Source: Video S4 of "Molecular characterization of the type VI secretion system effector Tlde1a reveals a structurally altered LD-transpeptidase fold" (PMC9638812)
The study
Tlde1a is a Salmonella Typhimurium effector enzyme that acts on peptidoglycan, the cell wall layer in the periplasm. The authors study its structure and change single conserved residues to test which ones matter for its activity and toxicity.

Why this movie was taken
It is one of ten matching time-lapses, one each for the wild-type effector and nine point mutants. Here E. coli carry plasmid pBRA SP-Tlde1 W90A: tryptophan 90 is replaced by alanine, and a signal peptide sends the protein to the periplasm. Cells were pre-grown with glucose (expression repressed), then spotted on an LB-agarose pad with 0.2% L-arabinose (expression induced) plus streptomycin. Single grey-scale panel, 63x phase objective; no fluorescent marker is described. Images every 15 min at 30 °C for 17 h; printed clock in hours:minutes, 00:00 to 17:00. Scale bar 5 µm.

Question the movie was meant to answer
How do cells making this variant grow, divide and look over time after induction?

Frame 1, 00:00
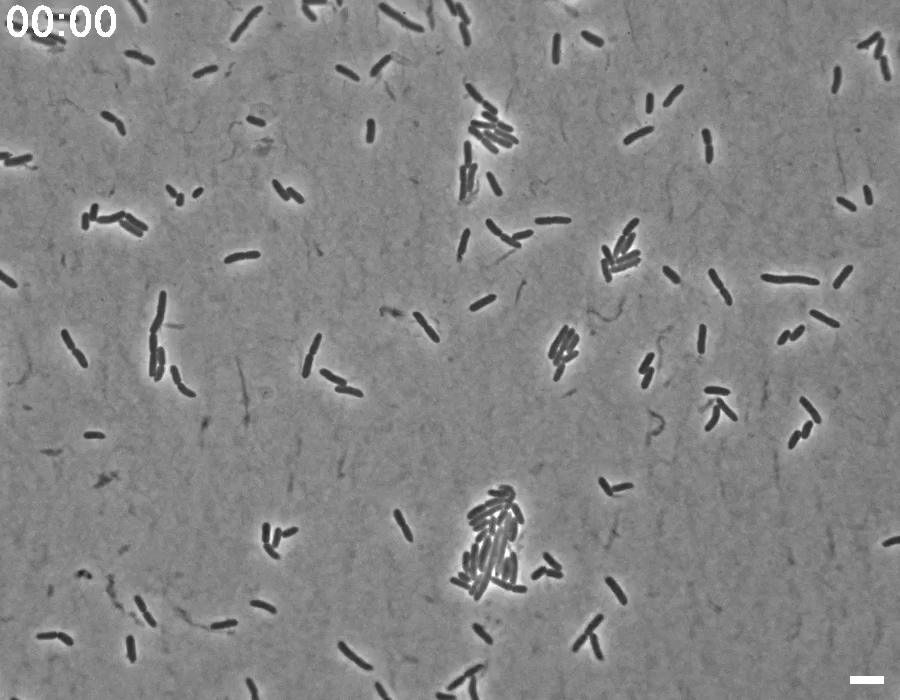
These E. coli keep their rod shape because the peptidoglycan sacculus, a mesh of glycan strands cross-linked by short peptides, bears the turgor pressure. To grow, they must insert new wall along their sides, then build a septum at midcell and split it. Tlde1a attacks this process from the periplasm. Earlier work showed that it trims the tetrapeptide stems and swaps their terminal D-alanine for other D-amino acids, which probably starves the cross-linking enzymes of usable substrate; poisoned cells swell, divide badly and lyse. Here the signal peptide exports the W90A variant, so arabinose tests whether the enzyme still harms the wall without tryptophan 90.

At this point the wall machinery looks intact, as expected when glucose has kept expression off and little effector can have accumulated. Most cells are smooth, phase-dark rods about 3–6 µm long, so they retain dense cytoplasm. Many are notched at midcell or lie end to end as pairs, evidence of recent or ongoing division. Two rods of about 7.5–8.5 µm may simply have delayed division. The crowded clump already contains a pale, unusually long file of about 11 µm, either one filament or rods joined end to end; it could be a damaged cell or one lying under its neighbours, but in either case it precedes induction. A single frame cannot show growth, so this is the baseline for judging the variant.

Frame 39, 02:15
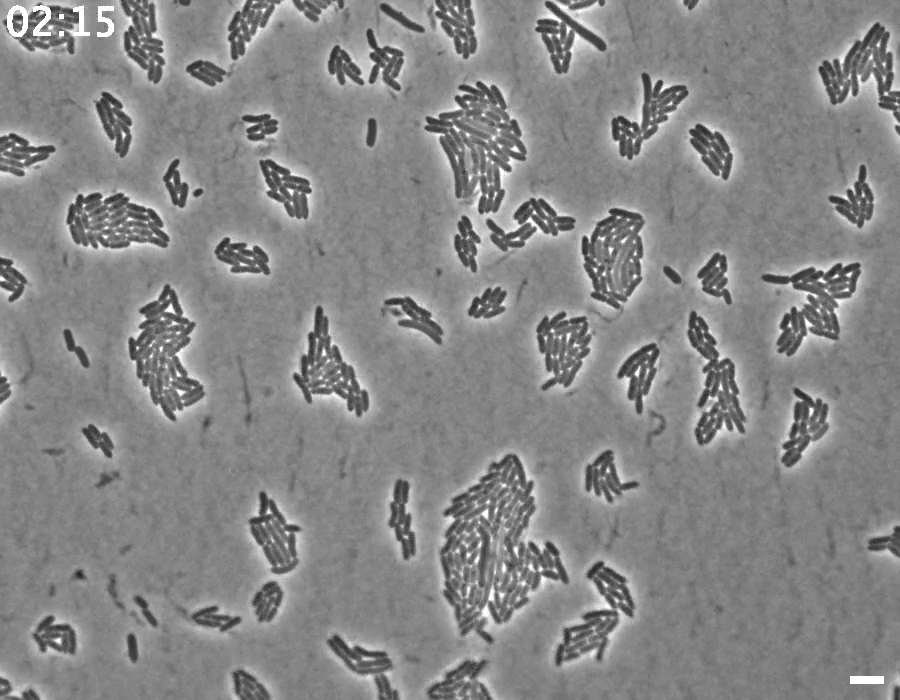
The E. coli are growing and dividing nearly unhindered: their wall synthesis keeps pace with the cytoplasm, so single rods have become groups of roughly six to eight and larger starting groups have become tight, flat microcolonies. That is two to three doublings, about 45–65 min each. Daughters stay short, straight and phase-dark, with no clear swelling or lysis, so both side-wall insertion and septation work in most cells. The longest starting rod, about 8.5 µm, had divided by about 01:00, supporting delayed division.

Either W90A does little harm, or too little has been made and exported, since arabinose must first overcome glucose repression; this early stage cannot separate the two. One rod has lengthened from about 4 to 11 µm without dividing, and one inside the clump from about 4.5 to 8.5 µm, so septation lags in a minority that still makes side wall. A few lone cells, including the other long starting rod, hardly grew from the start, so they were probably dormant, dead or plasmid-free under streptomycin. The pale file in the clump has kept its length of about 11 µm while dense rods multiply around it. It is therefore probably a non-growing, perhaps partly emptied, cell or chain that was already there at 00:00, although overlap with neighbours could add to its paleness.

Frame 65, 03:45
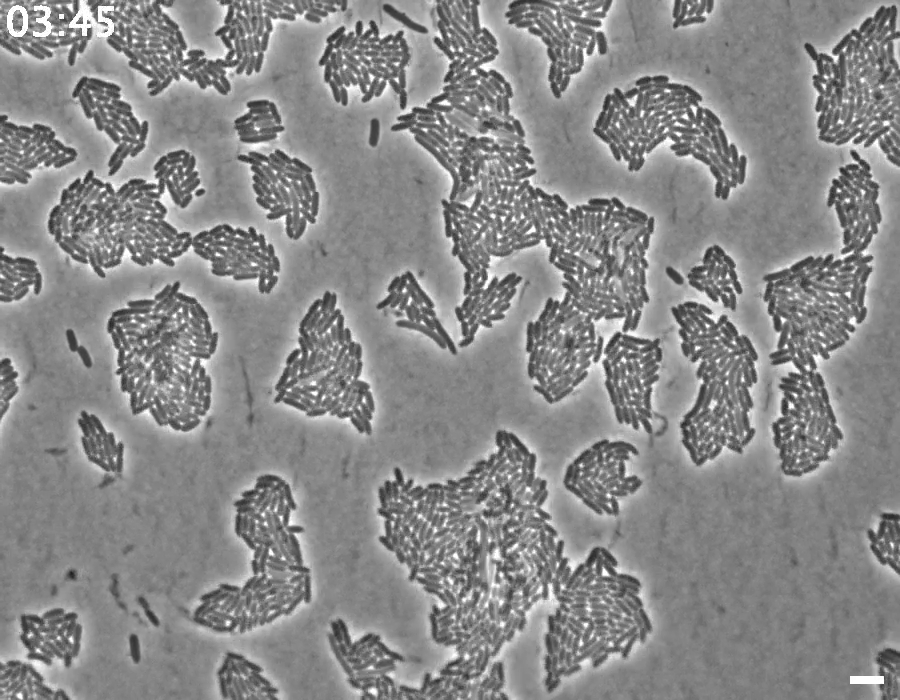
The E. coli still grow fast, but no longer uniformly. Small colonies gained about 2.7–2.8-fold in area in 90 minutes, close to the earlier pace, whereas larger ones only about doubled. Dark patches that appear inside the larger colonies probably mark cells forced into a second layer, so part of their growth is hidden from flat area; local crowding may also have begun to slow them. Each cell keeps inserting side wall and most complete septa, so daughters remain short rods, and I see no clear lysis or rounding. Elongating cells push neighbours outward, filling the gaps in branched colonies until separate ones meet.

The 11 µm rod formed a midcell constriction at about 02:30 and separated by 02:45, and one daughter divided again by about 03:15, so its septation was delayed rather than blocked. Another curved rod, sister to a normally dividing lineage near the centre of the field, has instead lengthened to about 8 µm undivided. Such exceptions leave the main reading intact: growth after almost four hours on arabinose makes slow induction a weaker explanation and favours a weakly toxic W90A, perhaps because losing tryptophan 90 impairs catalysis or folding. Low expression or poor export would look the same, though. The pale file in the central clump still has not grown and is being buried. The lone cells also hardly grow while neighbours multiply, so their arrest is cell-specific rather than caused by the pad.

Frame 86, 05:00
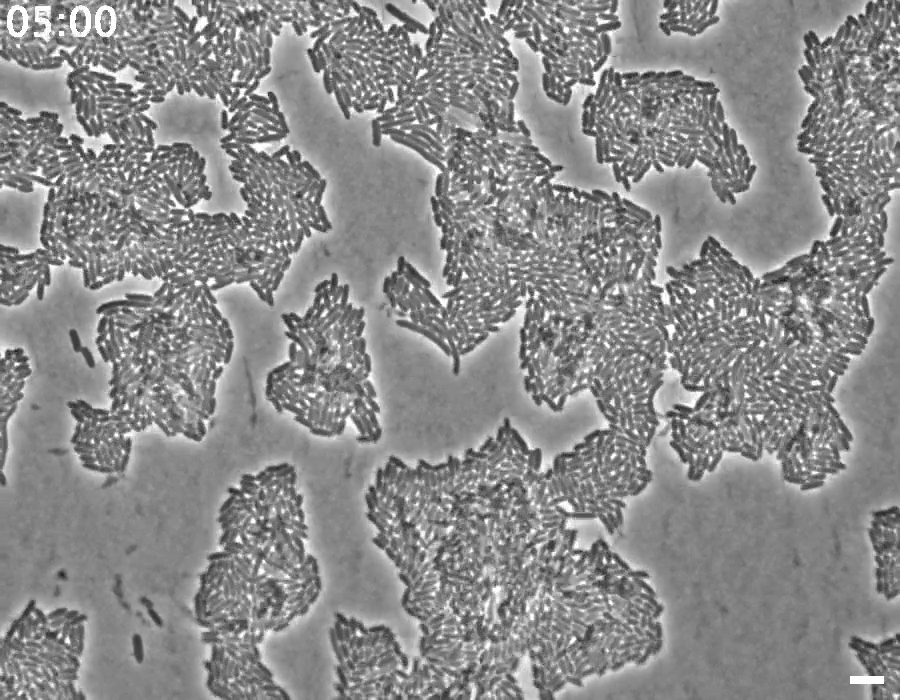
The E. coli keep elongating and dividing after five hours on arabinose, and separate microcolonies on both sides of the field have merged into continuous sheets. Cells inside remain intact rods, and I see no wave of swelling or lysis, so the wall still tolerates whatever W90A is present.

Outward spread is slowing, however: the occupied area grew by only about 40% in 75 minutes, after doubling in the previous 90. Dark mottling has grown in several interiors, fitting cells pushed into a second layer, so flat area now underestimates growth. Many daughters also look shorter, as in other E. coli when growth slows and division continues; local nutrient depletion is a likely cause. Toxic blockage of septation should instead leave filaments, and only occasional long rods are visible: a side-by-side bundle of a few, up to about 9–10 µm, beside the upper central gap, and the curved rod of the central gap below, now about 9 µm and still undivided.

A pale patch about 5–6 µm long in the upper central colony is a few rods lying side by side, fading from about 03:00 without spreading. They could be emptied cells, or cells squeezed out of focus. One non-growing lone rod has been engulfed and another just reached by a colony edge, while others stay unchanged on open agar.

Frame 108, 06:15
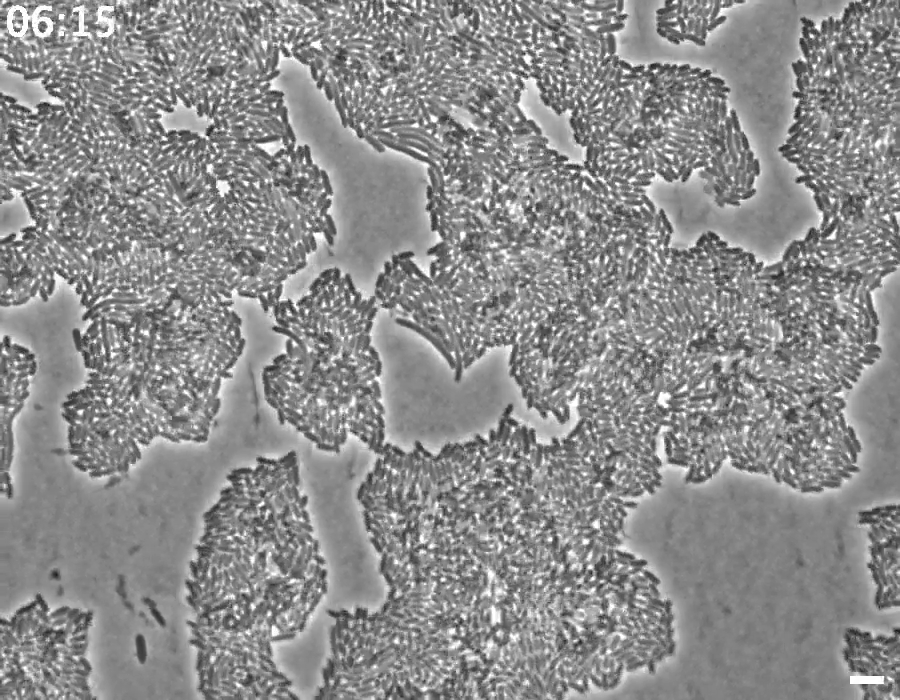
The E. coli are leaving rapid growth, probably on the way to stationary phase. Cells elongated and divided, closing gaps between colonies until nearly all the upper field became one sheet and the central and lower colonies fused. Spread slowed gradually: the newly covered area fell by roughly a quarter, from about 730 µm² in the first half hour to about 520 µm² in the last, although open agar remains, so lack of space is not what slows them. Neighbouring colonies probably draw down shared nutrients and oxygen, while some growth goes into the thickening, mottled interiors.

Cells in the sheets are now mostly short, many about 2–3 µm, which fits septation outlasting elongation. W90A therefore still does not block division broadly, although a late, mild wall effect could also contribute to the slowdown. A few curved rods near 10 µm persist at colony edges; the one at the central gap lengthened from about 9 to 11 µm without dividing, so such cells keep building side wall while septation fails or lags. I see no swelling or spreading lysis. The arrested pair beside the left colony has been overtaken by its edge, while other lone rods remain unchanged.

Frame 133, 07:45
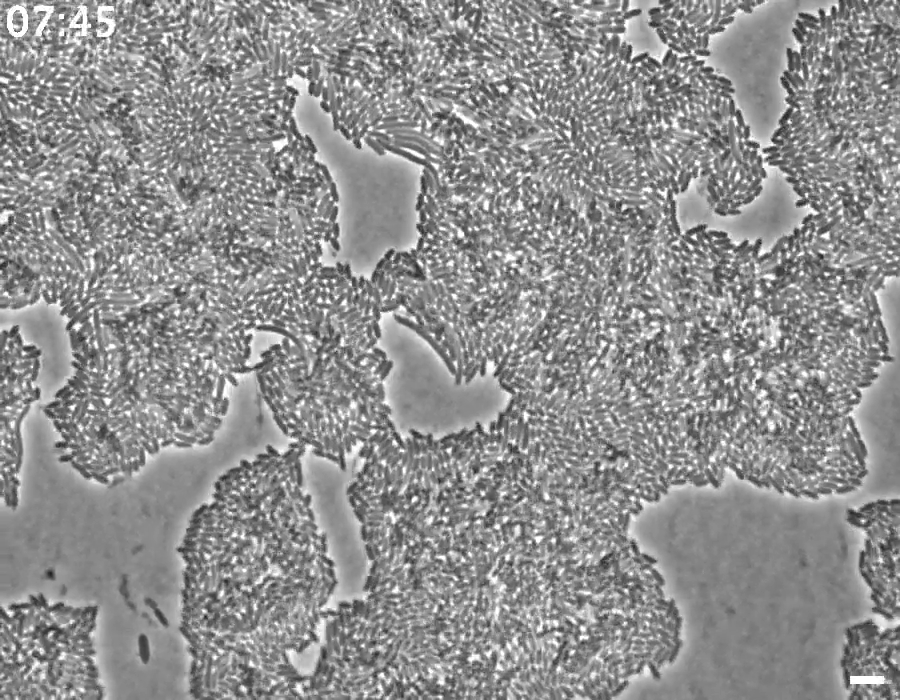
The E. coli have slowed further but not stopped: they still make enough wall and cytoplasm to creep forward on the way to stationary phase. Most free edges moved only about 0.5–1.5 µm in 90 minutes. That was enough for cells to close the narrow gaps within the upper sheet and the inlet beside the central gap, while the larger openings only shrank. Some growth still goes upward, since dark mottling has spread, most strongly in the right-hand sheet. Its bright-dark patches fit overlapping cells better than lysis, because I see no clear ghosts or swollen cells.

Several curved rods of roughly 10–12 µm at the gap margins stay intact and phase-dark without visibly dividing. The one at the lower central gap still lengthened, from about 11 to 12 µm, so its wall synthesis outlasts its failed septation. Mild interference of W90A with septation could explain such rods, as could chance division failures; their neighbours are short, so division is not broadly blocked. The remaining lone cells are unchanged.

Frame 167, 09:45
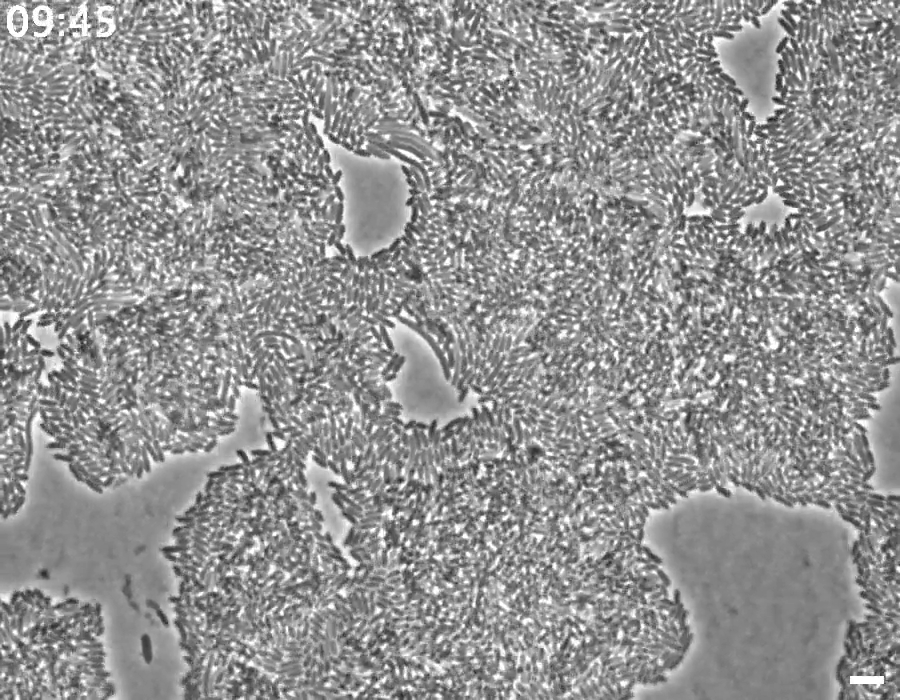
The E. coli are still growing, but only at a trickle: a fraction of cells keep adding wall and pushing neighbours sideways, so the population is nearing stationary phase without having reached it. Over two hours, cells at the margins of the two largest openings advanced about 1 µm or less on average, and those at the central gaps about 1.5–2 µm. That sealed small pockets, nearly closed the left-hand channel, and joined the right-edge colonies to the main sheet. Edges facing the largest open agar moved least, which again points to shared nutrient or oxygen limitation rather than lack of room; growth behind the margins probably pushes cells into the small gaps.

Most cells remain short, intact rods, with no evident wave of swelling or ghosts. The strong bright-dark patches in the right-hand sheet have become more even, which favours shifting overlap over spreading lysis. Long curved rods beside the central gaps persist without visible division, and one has been enclosed as its pocket filled; the one at the lower gap has now stopped lengthening at about 12 µm. These septation failures remain rare, so ten hours on arabinose still fits weak W90A toxicity, or low expression. The lone cells stay inert.

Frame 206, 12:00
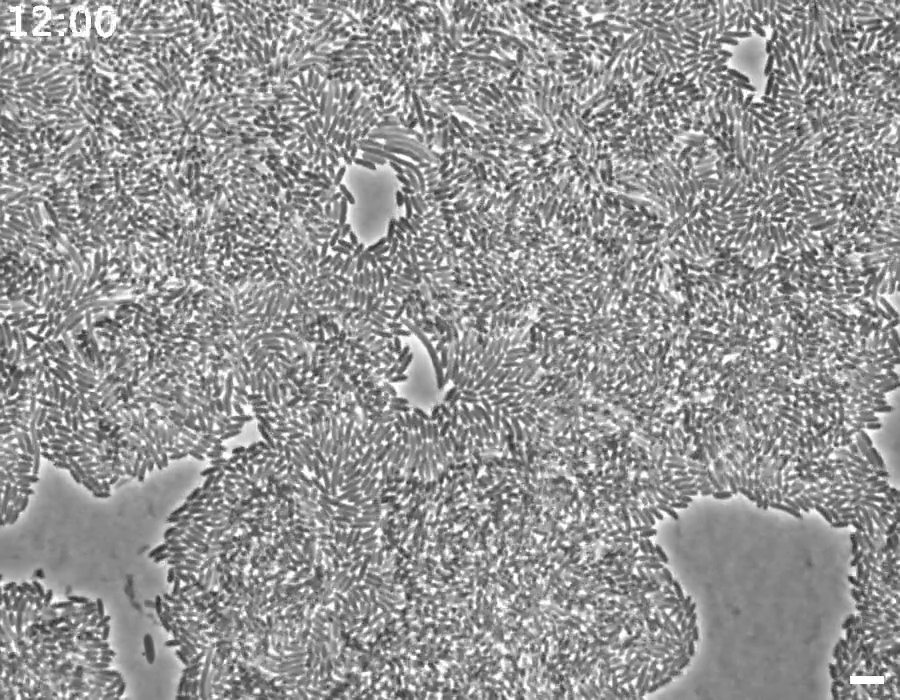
The E. coli are still adding mass at a trickle after twelve hours, so enough of them keep building wall to push neighbours into the remaining space. Within about 105 minutes the cells closed two small pockets in the right-hand sheet and the narrow slit between the lower colonies, then pinched the left opening's branch into an isolated pocket. Margins of the large lower-right opening advanced only about 0.5–1.5 µm. Small gaps fill first partly because their opposing edges are close, but the stalled open edge again fits resource limitation in the surrounding population.

Most cells remain short, phase-dark rods without visible swelling, and several mottled interiors look more even, probably as crowded cells shift, though focus could contribute. The long curved rod bordering the central gap is still intact and undivided. The left colony's edge has reached and rotated one non-growing rod, which moved passively; others remain unchanged. Persistent shape and dense contents continue to favour weak W90A toxicity or low expression, which this movie cannot separate.

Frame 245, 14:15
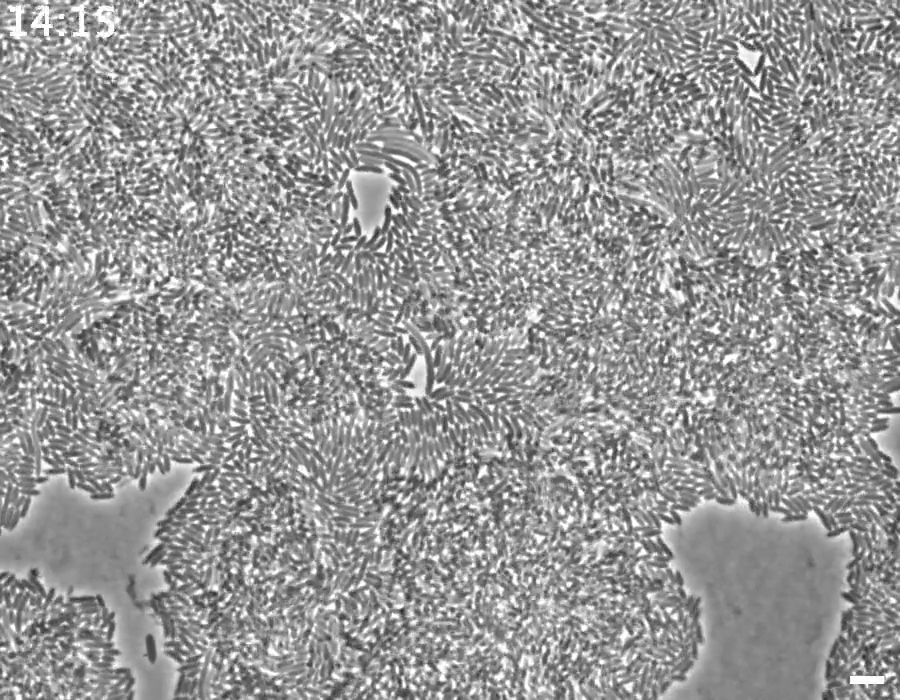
The E. coli still make wall and cytoplasm after fourteen hours on arabinose, but only slowly, so this remains a long approach to stationary phase. Cells sealed the isolated pocket beside the left opening by about 13:30 and reduced the upper-right one to a small triangle. The two central gaps narrowed steadily. Margins did not all move alike: cells around the upper central gap advanced about 1.1 µm in 135 minutes, roughly twice the 0.5–0.7 µm at the two large openings. Pockets therefore close partly because their sides are near, and partly because cells are pressed into them from all around; the slow edges beside the most open agar still fit resource limitation.

Sheet pressure also turns rods: several now lie along the upper central gap's rim instead of pointing into it. The long curved rod at the lower central gap was pushed inward, and a bundle of long rods above the upper gap persists, all intact and without visible division. Most neighbours stay short and dense, without evident swelling or lysis, so the wall still holds. That keeps weak W90A toxicity likely, with low expression not excluded. The lone rod in the left opening remains inert.

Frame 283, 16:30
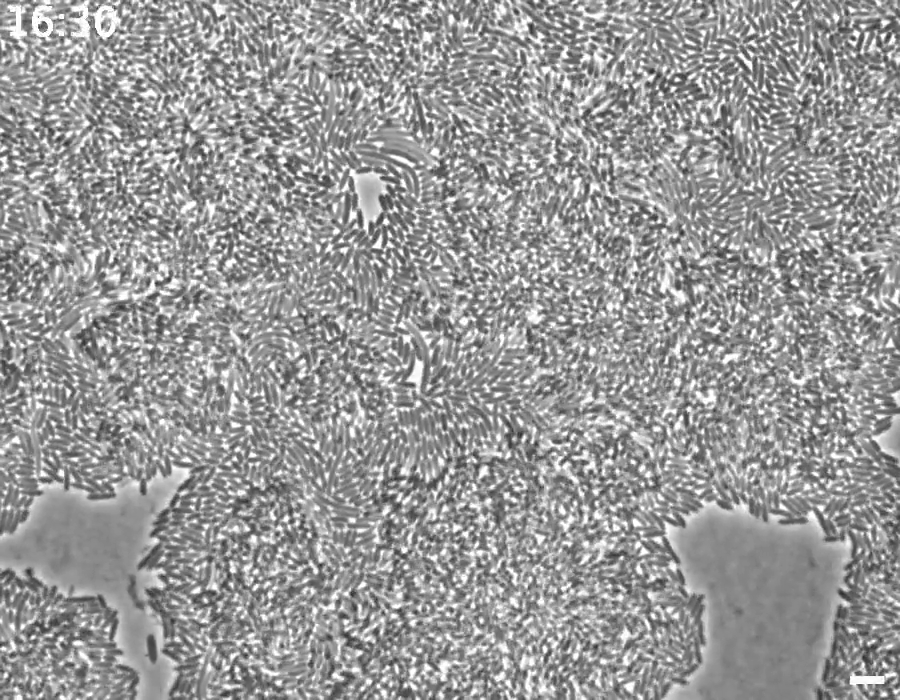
The E. coli are now very close to stationary phase: wall synthesis continues, but cells at the margins of the large openings advanced only about 0.3–0.5 µm in 135 minutes. Only small spaces changed clearly. Neighbours filled the triangular upper-right pocket by about 16:00, and cells crept into the upper central gap from its narrow end and from one flank, cutting its width from about 5.5 to 4–4.5 µm. The lower central gap shrank from about 2 µm to little more than 1 µm across.

The long curved rod and the bundle above the upper gap remain intact, still without visible division. The curved rod looks a little paler, which packing against neighbours could explain. I see no swelling or spreading lysis.

Late survival is weak evidence for harmlessness, since cells that barely grow demand little new wall and may express little effector as nutrients run out. The better evidence is the hours of rapid growth and division after induction. In the matching wild-type movie, growth stalls by about 05:00 and cells then swell and lyse, so the contrast fits W90A being only weakly toxic; expression data are still needed to exclude poor production or export.

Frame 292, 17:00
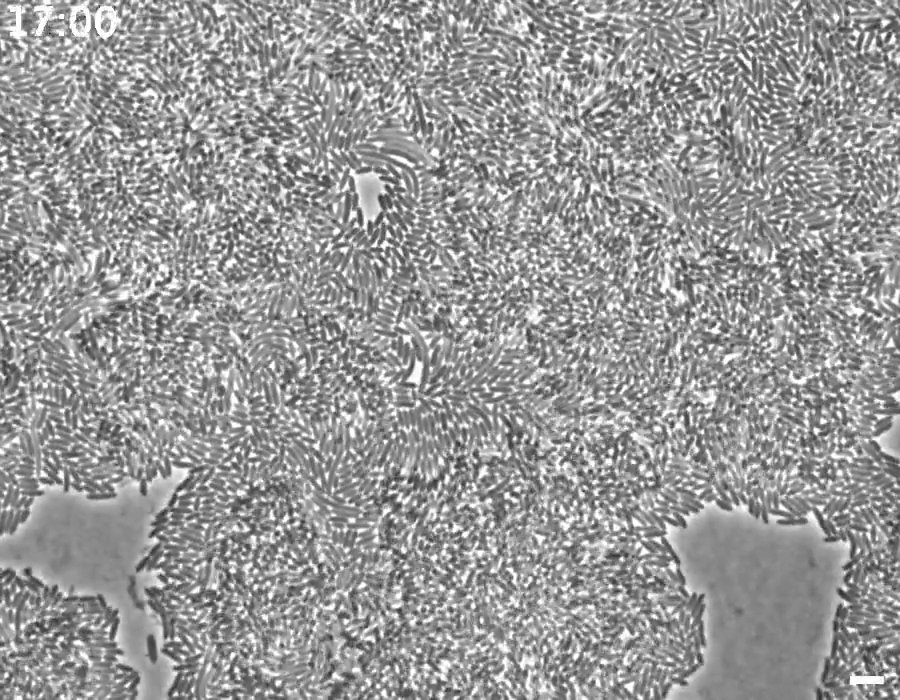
The E. coli show no measurable spread in the final half hour: cells bordering the large openings and both central gaps hold essentially the same positions. At the previous pace of under 1 µm in 135 minutes, they would have advanced only about 0.2 µm, so this interval cannot tell true stationary phase from continued very slow growth. Slight changes in the mottled lower interior could be small shifts among overlapping cells or focus, and are not evidence of division or death.

The sheet ends as mostly short, intact rods. The long curved rod and the bundle above the upper gap also stay whole and undivided, and the non-growing rod in the left opening is still inert. With no visible swelling or lysis after 17 hours on arabinose, the movie fits W90A being weakly toxic at most, probably because tryptophan 90 supports Tlde1a's activity or fold. It cannot show which, nor exclude poor production or export.

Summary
E. coli withstands turgor through its peptidoglycan wall, which must be extended along the sides for growth and at midcell for division. Tlde1a normally alters the wall's peptide stems, so induction of periplasmic W90A tests whether this variant still damages the process. Single rods and pairs at 00:00 had become groups of about six to eight by 02:15, doubling roughly every 45–65 minutes. Elongation and division stayed fast to about 03:45, although larger colonies already spread more slowly than small ones, and by 05:00 colonies were merging, with some cells probably pushed into a second layer. Spread slowed smoothly from 05:00 to 07:45 while open agar remained, and daughters became shorter. This fits an approach to stationary phase, probably from nutrient or oxygen depletion. From 07:45 to 16:30 the cells grew slowly and filled small pockets; no spread was measurable from 16:30 to 17:00. Most cells stayed short, dense rods throughout, with a few long rods, a few pale ones and no visible wave of swelling or lysis.

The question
The movie answers the descriptive question clearly for the population: after induction, most cells grow and divide well, then slow down as intact, mostly short rods. The strongest evidence is the expansion from 00:00 to 05:00, when active wall synthesis should expose wall damage. Frames from 07:45 to 17:00 show persistent integrity, but slow growth makes them a weaker test. Individual fates are lost in the crowded sheets, so rare lysis or mild division defects could be missed.

The companion movies sharpen this. With wild-type Tlde1, cells also multiply at first, but stop by about 05:00, then swell and lyse, leaving mostly ghosts by 17:00. Cells with C131A, which loses the cysteine expected to be catalytic, and with W93A spread into sheets of short rods as W90A does. W90A therefore behaves like a variant with little or no toxicity. Whether losing tryptophan 90 impairs catalysis, folding, production or export remains open; an empty-vector movie and periplasmic protein and activity measurements are needed.

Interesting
1. A minority of rods elongate without dividing. One reached 11 µm by 02:15 and then divided by 02:45. A curved rod at the lower central gap grew from about 6 µm at 01:30 to 12 µm at 07:45 and never visibly divided, and a bundle of long rods beside the upper central gap is present from 05:00 to 17:00. Residual W90A activity could delay septation, but the C131A movie also contains a filament of about 16 µm, so chance division failure is at least as likely. Lineage tracking with a W90A expression reporter and FtsZ label, against an empty vector, would test this.

2. A few lone rods stay non-growing while neighbours multiply; one in the left opening is still inert at 17:00. Similar inert rods occur in the C131A and W93A movies, so W90A is probably not the cause. They may be dormant, dead or plasmid-free under streptomycin. A pale 11 µm file in one starting clump also failed to grow and was pale before induction could act. Viability dye, a plasmid marker and transfer to fresh, drug-free medium would help.

3. Spread slows beside open agar after 05:00, so lack of space alone cannot explain it. The C131A and W93A sheets also slow while agar is still open, which favours shared depletion over late W90A stress; growth into a second layer could contribute. Lower seeding density, fresh-medium perfusion, an uninduced control and 3D imaging could separate these.

